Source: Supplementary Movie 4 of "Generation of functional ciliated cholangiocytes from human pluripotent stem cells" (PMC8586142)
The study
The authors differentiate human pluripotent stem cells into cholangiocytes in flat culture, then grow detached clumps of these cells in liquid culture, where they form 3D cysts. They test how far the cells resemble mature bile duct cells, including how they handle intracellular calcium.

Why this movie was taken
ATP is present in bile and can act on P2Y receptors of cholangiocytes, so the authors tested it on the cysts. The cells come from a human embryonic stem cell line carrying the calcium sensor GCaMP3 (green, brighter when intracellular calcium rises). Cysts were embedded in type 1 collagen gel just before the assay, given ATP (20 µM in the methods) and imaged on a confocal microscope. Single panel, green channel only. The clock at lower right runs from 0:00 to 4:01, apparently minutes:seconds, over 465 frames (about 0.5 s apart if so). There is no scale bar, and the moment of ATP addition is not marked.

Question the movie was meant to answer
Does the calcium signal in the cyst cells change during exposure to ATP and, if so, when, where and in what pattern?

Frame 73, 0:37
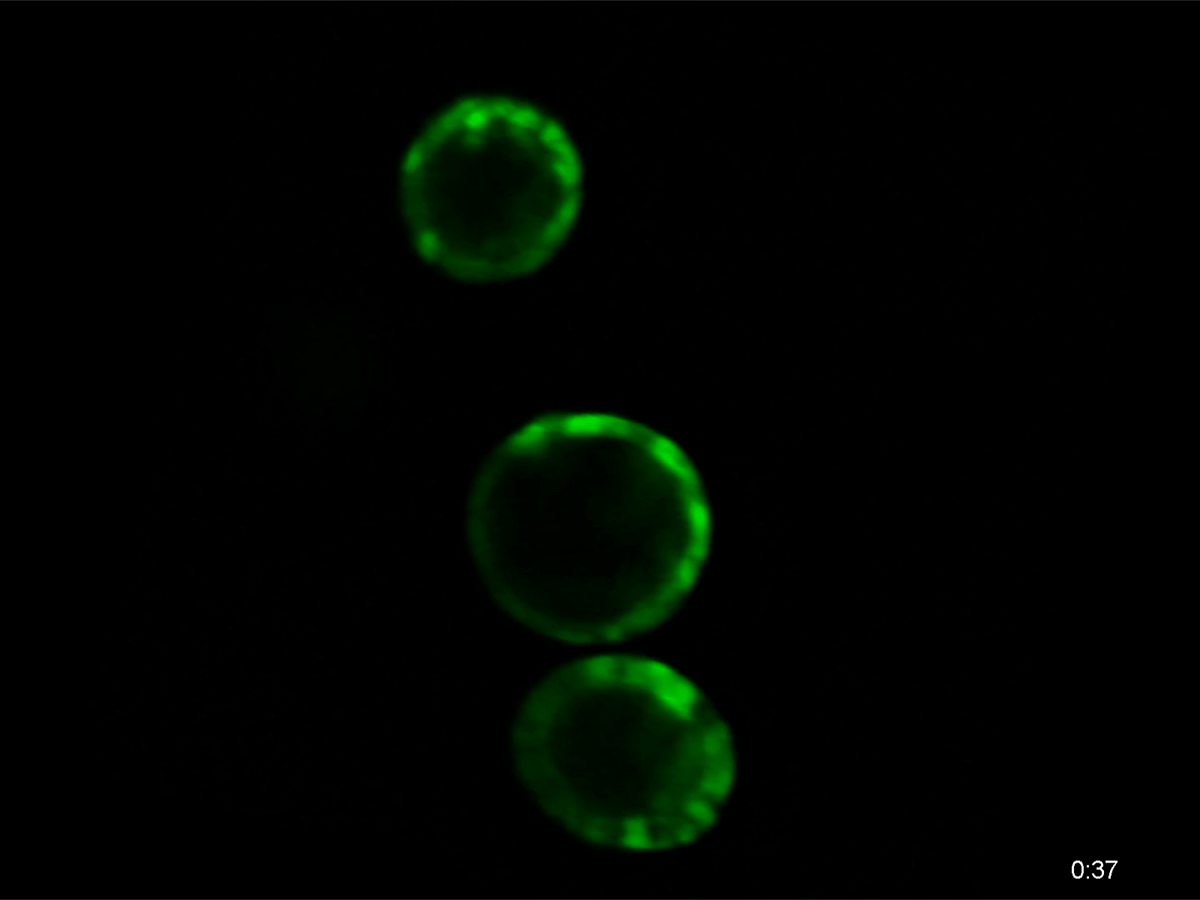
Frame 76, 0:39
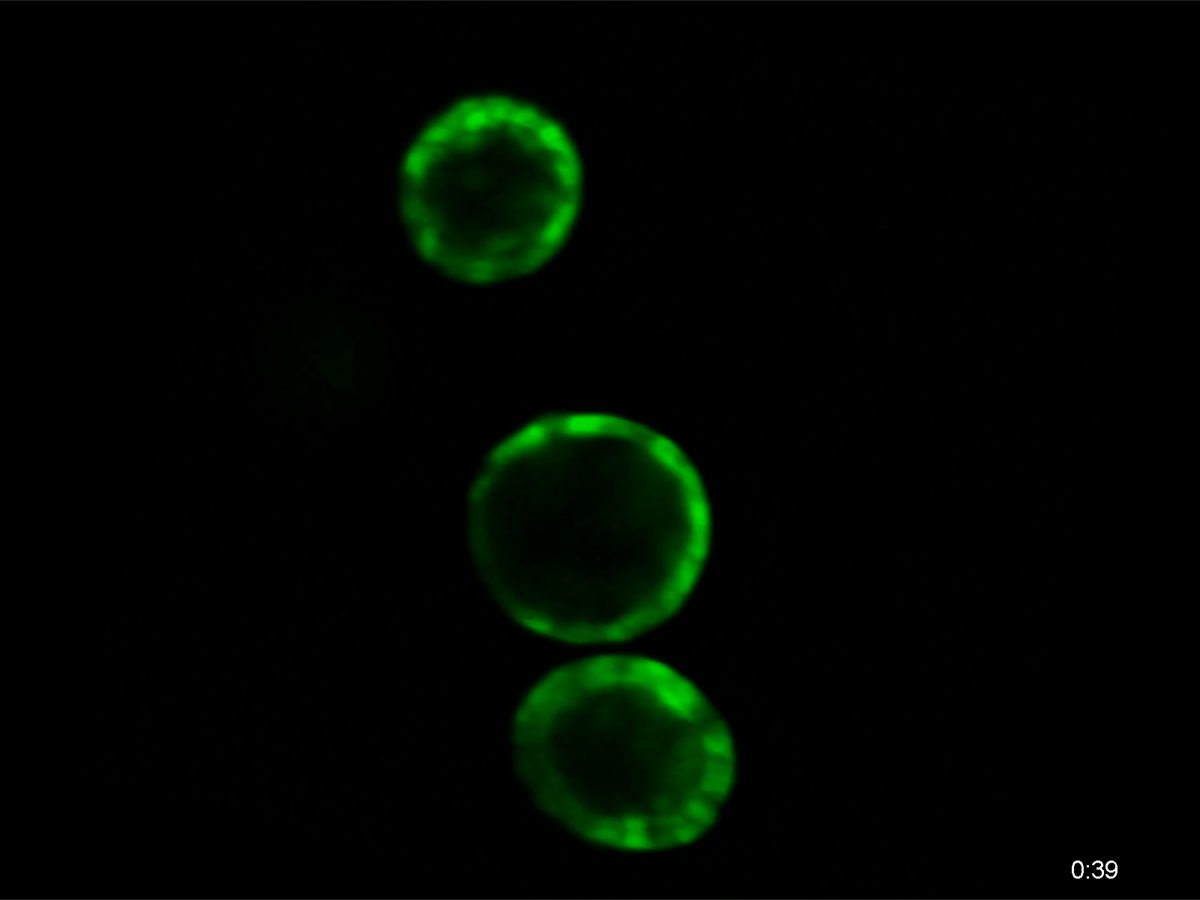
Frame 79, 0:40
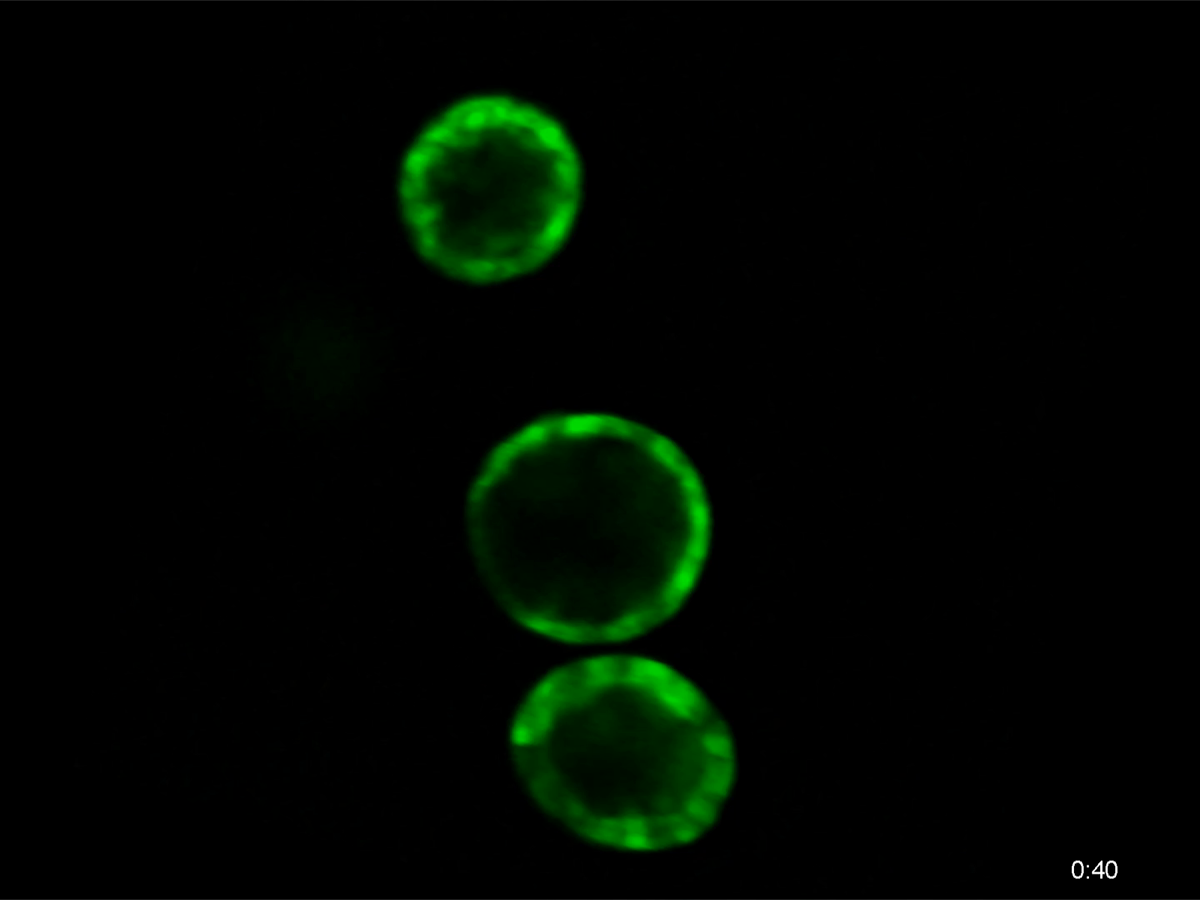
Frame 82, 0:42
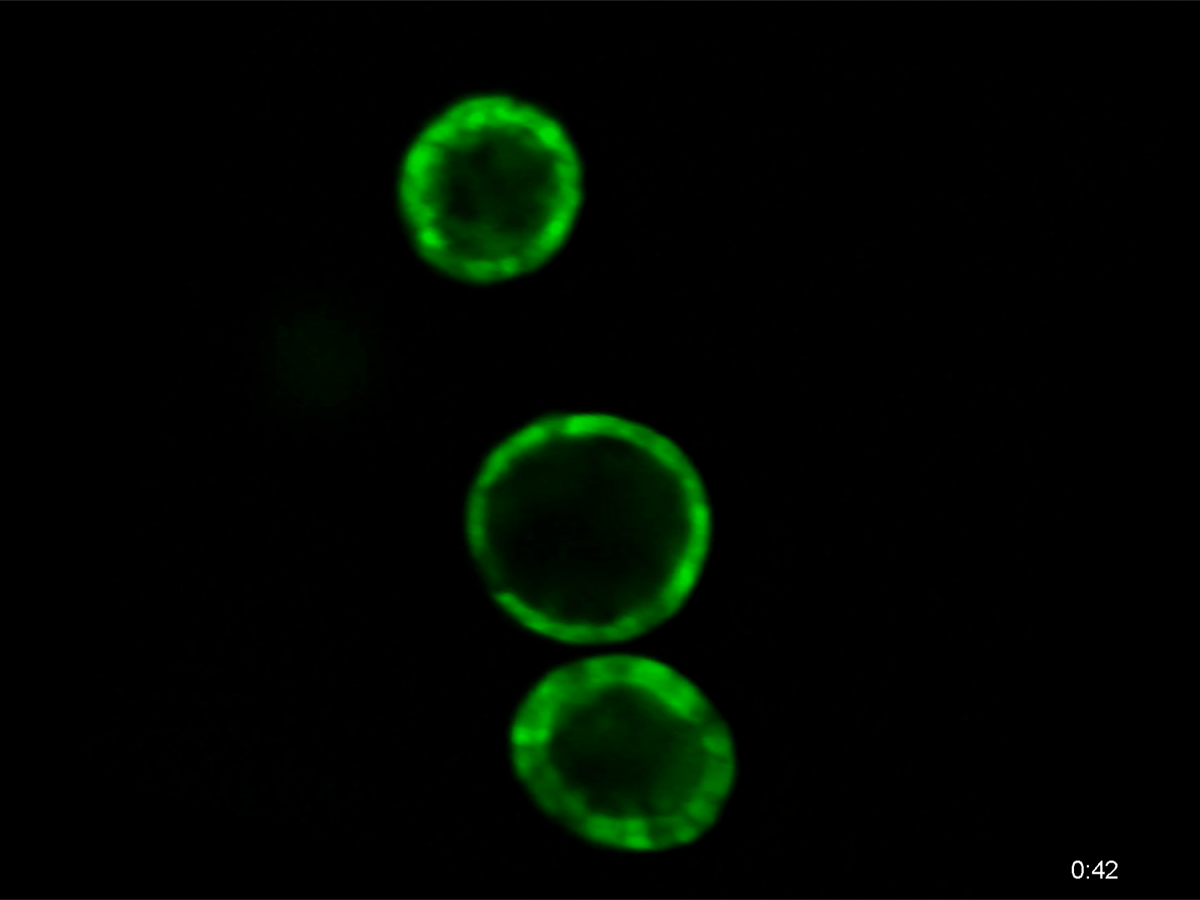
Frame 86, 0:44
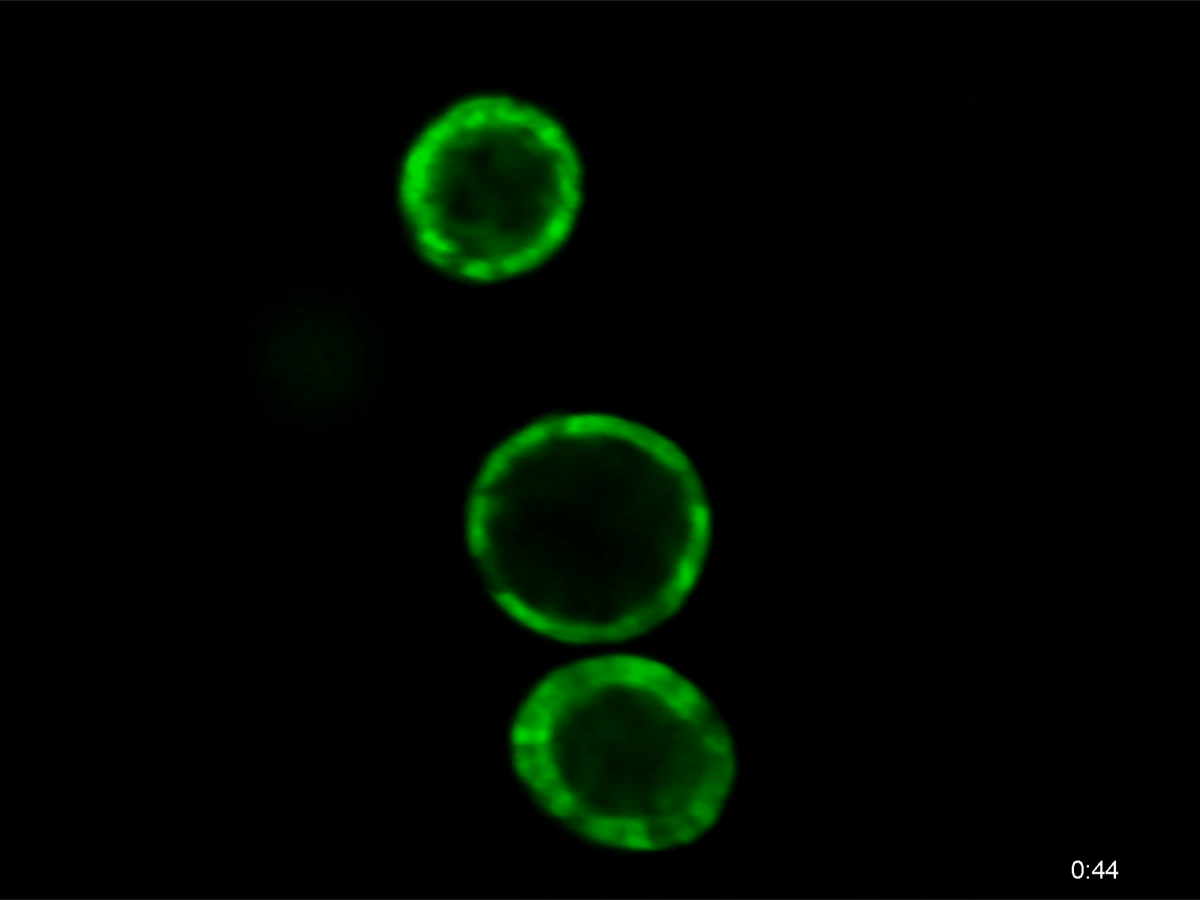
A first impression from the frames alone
A single flat ATP front cannot explain the order in which the three far sides respond. The far walls of the three cysts lie roughly on one straight line, with the middle cyst's far wall between the other two. Any planar front crossing the gel at constant speed should therefore reach it at an intermediate time. Instead the far wall is active by about 0:38-0:40 in the uppermost cyst and 0:40 at the lowest cyst's edge cell, while the middle cyst's far wall is still near rest at 0:40-0:41, rises at 0:42-0:44 and fills its last stretch only by 0:47-0:49. The notes mostly credit diffusion around each cyst, but this order requires something cyst-specific: a diffusion shadow behind the widest cyst, ATP breakdown at the cell surface, lower sensitivity there, or transmission along the wall. Which one is inference.

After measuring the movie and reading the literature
Middle cyst's late far side is not exceptional
When ATP reached three bile-duct-cell cysts, the far side of the middle cyst responded later than the top cyst's, but it did not reliably lag the lowest cyst's, and other wall stretches fit a simple ATP front even less well, so the order does not show that anything special happens at the middle cyst.

Three round cysts of bile duct cells in collagen light up as ATP arrives. The first reader saw the middle cyst's far, left wall respond last although it lies between its neighbours' far walls, and concluded that a single front cannot explain the order, so something cyst-specific is required.

The tests that could establish a cause cannot be run: there is no tracer, no inhibitor of ATP breakdown, no gap-junction blocker, and only one movie of three-dimensional cysts given ATP. The tests that could be run on timing came out mainly against the claim.

Onset was measured in 36 wall sectors per cyst. At 20% of the rise the far walls come on at 38.5 s (top), 41.6 s (middle) and 40.0 s (low), roughly as the reader described. But the top and low cysts have thick walls and strong lumen glow, which brings their apparent onset forward. Across 16 combinations of threshold and glow subtraction, the middle far wall trails the top one in 16 of 16, by 1.9-3.3 s, but trails the low one in only 12 of 16, with medians from 1.8 s later to 0.7 s earlier. The claimed order therefore holds against one neighbour and not securely against the other.

A constant-speed plane does fail. Diffusing ATP slows, however, and a plane of any speed profile leaves the middle far wall only 0.4-0.8 s late, and a slightly curved front 0.0-0.3 s, within sector scatter of 0.7-1.4 s; held out of the fit, it is 0.9-1.9 s late. That is not exceptional: of 108 five-sector windows, 5 to 14 are at least as late, depending on the measure, mostly the underside of the top cyst. The front is imperfect everywhere, not specifically behind the middle cyst.

A diffusion shadow may contribute. Delay rises with diameter in three of three cysts at 20% of rise, but not at the lowest threshold. Simulated impermeable cysts reduce the middle residual, yet barely improve the overall fit, predict the middle and low walls together, and need implausibly fast diffusion. The shape of delay in the middle cyst suggests build-up behind an obstacle, while the top cyst fits a plain front better. An out-of-focus object further left responds before the middle far wall, but its depth is unknown.

The paper shows this event in Fig. 6 and Supplementary Fig. 14 with whole-cyst traces and no wall order. The nearest other paper opened, PMC8548913, describes ATP-mediated spread between cholangiocytes, without this geometry. What is seen is uneven arrival in one event; cause is untested. Interest is low.

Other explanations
Probabilities overlap.
1. Stray light alone. For: subtraction cuts B-C from 1.54 to 0.57 s at 20%. Against: B-A stays 1.9-3.3 s in 16 of 16. Alone 0.1; as a contributor likely.
2. Lower sensitivity or sensor signal in B's far wall. For: two of its sectors peak at 66-76. Against: adjacent sectors peaking at 126-139 are equally late. 0.07.
3. ATP breakdown at the cell surface. Untested; would resemble a passive shadow. 0.07.
4. Wall transmission (gap junctions or released ATP). In B a constant-speed wall wave (rms 0.90 s) fits worse than accumulating delay (0.49 s) and about like a cosine plane (0.93 s); in A the cosine plane is best (0.82 against 0.91 wall wave and 1.03 accumulating). Not excluded; 0.05.
5. Front tilted in depth. An out-of-focus object left of all far walls passes 6 SD at 37.4 s and 20% at 38.4 s, before B's far wall; two control patches stay flat. Its depth is unknown, so it cannot tell shadow from tilt. Simulated tilts of +/-35 deg did not remove B's residual. 0.25.

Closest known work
PMC8586142 (source, opened in passages): same movie; ATP-evoked transients and whole-cyst traces, no onset map. What is left as new is only a sector-by-sector timing description of one event.
PMC8548913 (nearest other paper opened, in passages): mouse cholangiocytes; its discussion says calcium waves pass from stimulated to neighbouring cells mainly through ATP acting on P2X4. Same cell type and ligand; no cyst geometry or arriving agonist front. It makes rival 4 plausible but does not test it.
PMC5640625 (abstract only): astrocyte calcium waves, gap junctions near and ATP diffusion far; self-generated wave, different cells.
Nine searches showed no paper on agonist arrival order around cysts among the titles and openings returned. Slow agonist delivery around an obstacle is established knowledge.

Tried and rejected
My first draft said the middle far wall is last at every threshold; a check overturned this against the lowest cyst (reversed in 4 of 16 analyses). It also leaned on a shadow behind the widest cyst; the window test and model predictions do not single that out.
Constant-speed plane (leaves B late). Quadratic, cubic and per-cyst-offset planes leave B far +1.1 to +2.4, +0.6 to +1.5 and +1.5 to +2.5 s, so one uniform delay for cyst B does not explain it.
First blob measurement fell on the edge of cyst A; redone in a check. First obstacle simulation gave no obstacle fits because of sampling inside spheres; redone in a check.
Movie 6 plane fit is poor (rms 2.7 against SD 4.0 s) and does not test cyst shadows.

